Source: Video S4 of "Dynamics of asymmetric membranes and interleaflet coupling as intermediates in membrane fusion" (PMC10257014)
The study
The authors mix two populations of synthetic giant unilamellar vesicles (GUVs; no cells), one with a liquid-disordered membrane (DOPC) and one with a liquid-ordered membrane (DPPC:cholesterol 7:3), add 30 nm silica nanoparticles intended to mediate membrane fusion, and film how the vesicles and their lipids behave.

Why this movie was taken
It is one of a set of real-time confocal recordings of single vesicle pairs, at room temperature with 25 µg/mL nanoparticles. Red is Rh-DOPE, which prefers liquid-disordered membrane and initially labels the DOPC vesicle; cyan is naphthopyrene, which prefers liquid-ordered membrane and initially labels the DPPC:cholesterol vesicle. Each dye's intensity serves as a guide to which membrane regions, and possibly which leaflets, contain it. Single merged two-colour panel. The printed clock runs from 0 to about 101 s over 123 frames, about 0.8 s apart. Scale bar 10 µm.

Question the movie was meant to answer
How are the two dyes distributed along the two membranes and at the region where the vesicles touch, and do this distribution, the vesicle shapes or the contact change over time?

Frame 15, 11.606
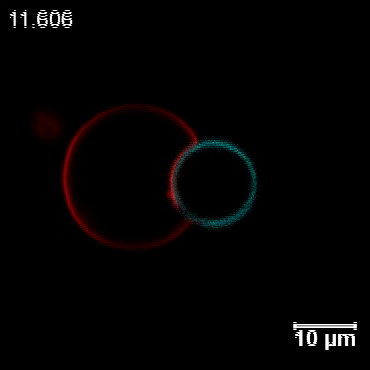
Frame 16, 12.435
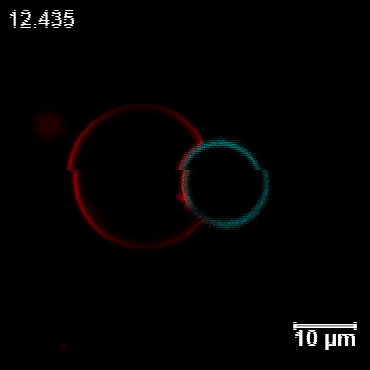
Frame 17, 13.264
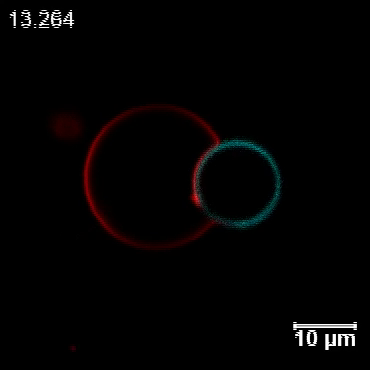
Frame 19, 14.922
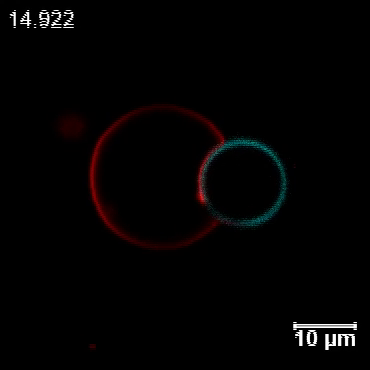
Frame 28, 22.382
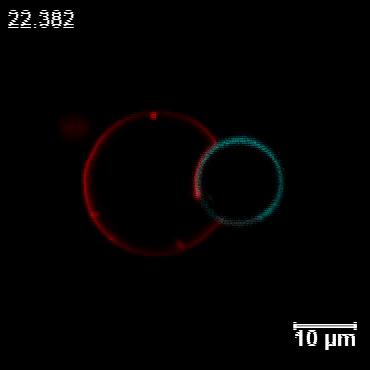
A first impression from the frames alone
Two membranes expected to have the same hybrid make-up carry different dye. If the contact is hemifused, the partition (DOPC inner leaflet plus ordered inner leaflet) and the exchanged zone (DOPC-derived outer leaflet plus ordered inner leaflet) should look alike. The frames show strong Rh-DOPE in the zone and none clear in the partition, on the two sides of one junction, while naphthopyrene is low in both. This may mean that Rh-DOPE behaves differently in the two DOPC leaflets, that the partition excludes it actively, or that the partition is not a simple diaphragm. It is a sharper test of the hemifusion model than either region alone.

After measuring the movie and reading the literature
Two similar hybrid membranes, only one holds dye
In one filmed pair of partly merged artificial vesicles, the membrane just outside the joint carries red dye while the partition just inside carries almost none, although the simplest model builds both from one layer of each vesicle; whether they really have the same make-up was not tested.

What is missing comes first. This is one event, and nothing in the files assigns dyes to leaflets or measures membrane order, so the hemifusion model itself cannot be tested here. What can be tested is whether the two regions differ in Rh-DOPE, and they do.

In simple hemifusion the partition is a DOPC leaflet facing an ordered leaflet. DOPC outer-leaflet lipid spilling onto the ordered vesicle gives the same nominal pairing outside the junction. Before opening, the contact holds full signal of both dyes and is two adhered bilayers. Between frames 11 and 12 Rh-DOPE vanishes at its lower edge; the free ordered membrane outside then gains Rh-DOPE and loses naphthopyrene.

Rh-DOPE brightness depends on orientation, so I divided by DOPC membrane of equal orientation. The zone interior holds 0.65 and the partition 0.03. Where the moving junction lets the same place be zone and later partition, the values are 0.73 and 0.09, a five- to eightfold gap depending on the bleed baseline. Orientation or bleed-through cannot produce this.

Naphthopyrene is reduced on both sides, but equality is less secure. At the same place it is 0.34 and 0.36, after correcting an unexplained brightening; in the interiors it is 0.35 and 0.22. The video clips dim cyan. The paper's plots give roughly half in both.

The best reading, about even odds, is that the ordered leaflet imposes order on the DOPC leaflet in the partition and expels Rh-DOPE, while the outer zone stays uncoupled and later retreats. The authors say this of each region separately and plot both in Fig. 5. The review I opened already recognises ordered-dominated, disordered-dominated and uncoupled states. What remains new is their direct contrast across one junction.

Several measurements count against it. The zone's Rh ratio starts at 0.49, as one leaflet predicts, but rises to 0.71 and briefly 1.15 with an outward red patch. Interior naphthopyrene differs 1.6-fold. The retreating arc has a bright tip like the retracting septum in mmc3. The partition may therefore not be DOPC on one face, or the zone may hold more than one DOPC leaflet. A strip on an intact ordered bilayer is less likely, because naphthopyrene falls there.

None of three other movies contains both regions, and the closest older paper on large diaphragms could not be read. Contrast: seen, once. Cause and equal composition: untested. Quenching by leaflet and Laurdan across the junction would decide.

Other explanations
1. Unequal composition, about 28%: the partition's lumen-facing leaflet is not plain DOPC (rim defects, flip-flop) or the DOPC contact bilayer retracted. FOR: the retreating red arc has a bright tip (about 950-1000 against about 650), resembling the retracting septum in mmc3; interior Npy differs from the zone. AGAINST: an intact Lo bilayer should keep full Npy, but it is clearly reduced.
2. The zone is more than a one-leaflet hybrid, about 15%: DOPC in both leaflets, or a DOPC strip on top. FOR: Rh ratio rises 0.49 to 0.71; outward patch in frames 70-83 (+0.72 px). AGAINST: Npy falls in parallel with Rh gain, which a strip on an intact Lo bilayer would not cause; red is not outside cyan in frames 45-70 (-0.33 px; adhered arc +0.91), though frames 20-45 are inconclusive (0.05, SD 0.45) and chromatic shift was not calibrated. A fully disordered bilayer should keep about 13% Npy (Kp 7.5) whereas the paper plots 0.56.
3. Rh quenched or displaced locally in the partition, about 4%: untested.
4. Orientation, bleed-through, focus, drift or bleaching, under 3%: the Rh gap survives at the same place on the circle, and the partition's left side is where Rh should be brightest; overall DOPC dimming is about 20%. The same-place test compares different times.

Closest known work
PMC10257014 (opened; source; nearest): same event, both regions measured and each interpreted. Left as new: setting the two regions against each other at matched orientation and place.
PMC9503047 (opened, passages): review; an ordered leaflet may order a DOPC leaflet, be disordered by it, or be uncoupled; a dioleoyl probe is depleted from induced ordered domains; covers vesicle-surface hemifusion work. Differs: no opposite states across one vesicle-vesicle hemifusion junction in the passages read.
PMC7198703 (opened, passages): review; antiregistered domains mainly in silico, sometimes metastable. Differs: no hemifusion in the passages read.
PMC5374201 (opened, passages): SNARE-driven GUV hemifusion, thought not to expand to a wide diaphragm. Differs: no ordered/disordered pair.
PMC11365115 (opened, passages): simulated pores at diaphragm rims; bears on rival 1 only.
PMC2849057 (Nikolaus 2010, large diaphragms between GUVs): tried, not in the open collection, unread; a real gap.

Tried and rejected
First circle fit diverged; discarded. One-leaflet to two-leaflet conversion of the zone: the pooled ratio rises 0.49 to 0.71, then 1.15; at fixed 60-69 deg it is nearly flat at 0.56-0.65 in frames 42-65, and 1.15 coincides with an outward patch, but the earlier rise is not fully explained, so this is doubtful rather than refuted. mmc3 as a one-leaflet calibration: its zone gives 0.475, 0.277 and 0.427 in three windows, all below the S4 zone's later value but too variable to calibrate it; its fit also fails after about frame 64. Ridge-pixel cyan check and the 190-345 deg ratio of a check: window reached the unopened arc, so not used. Orientation as the cause: rejected at the same place.

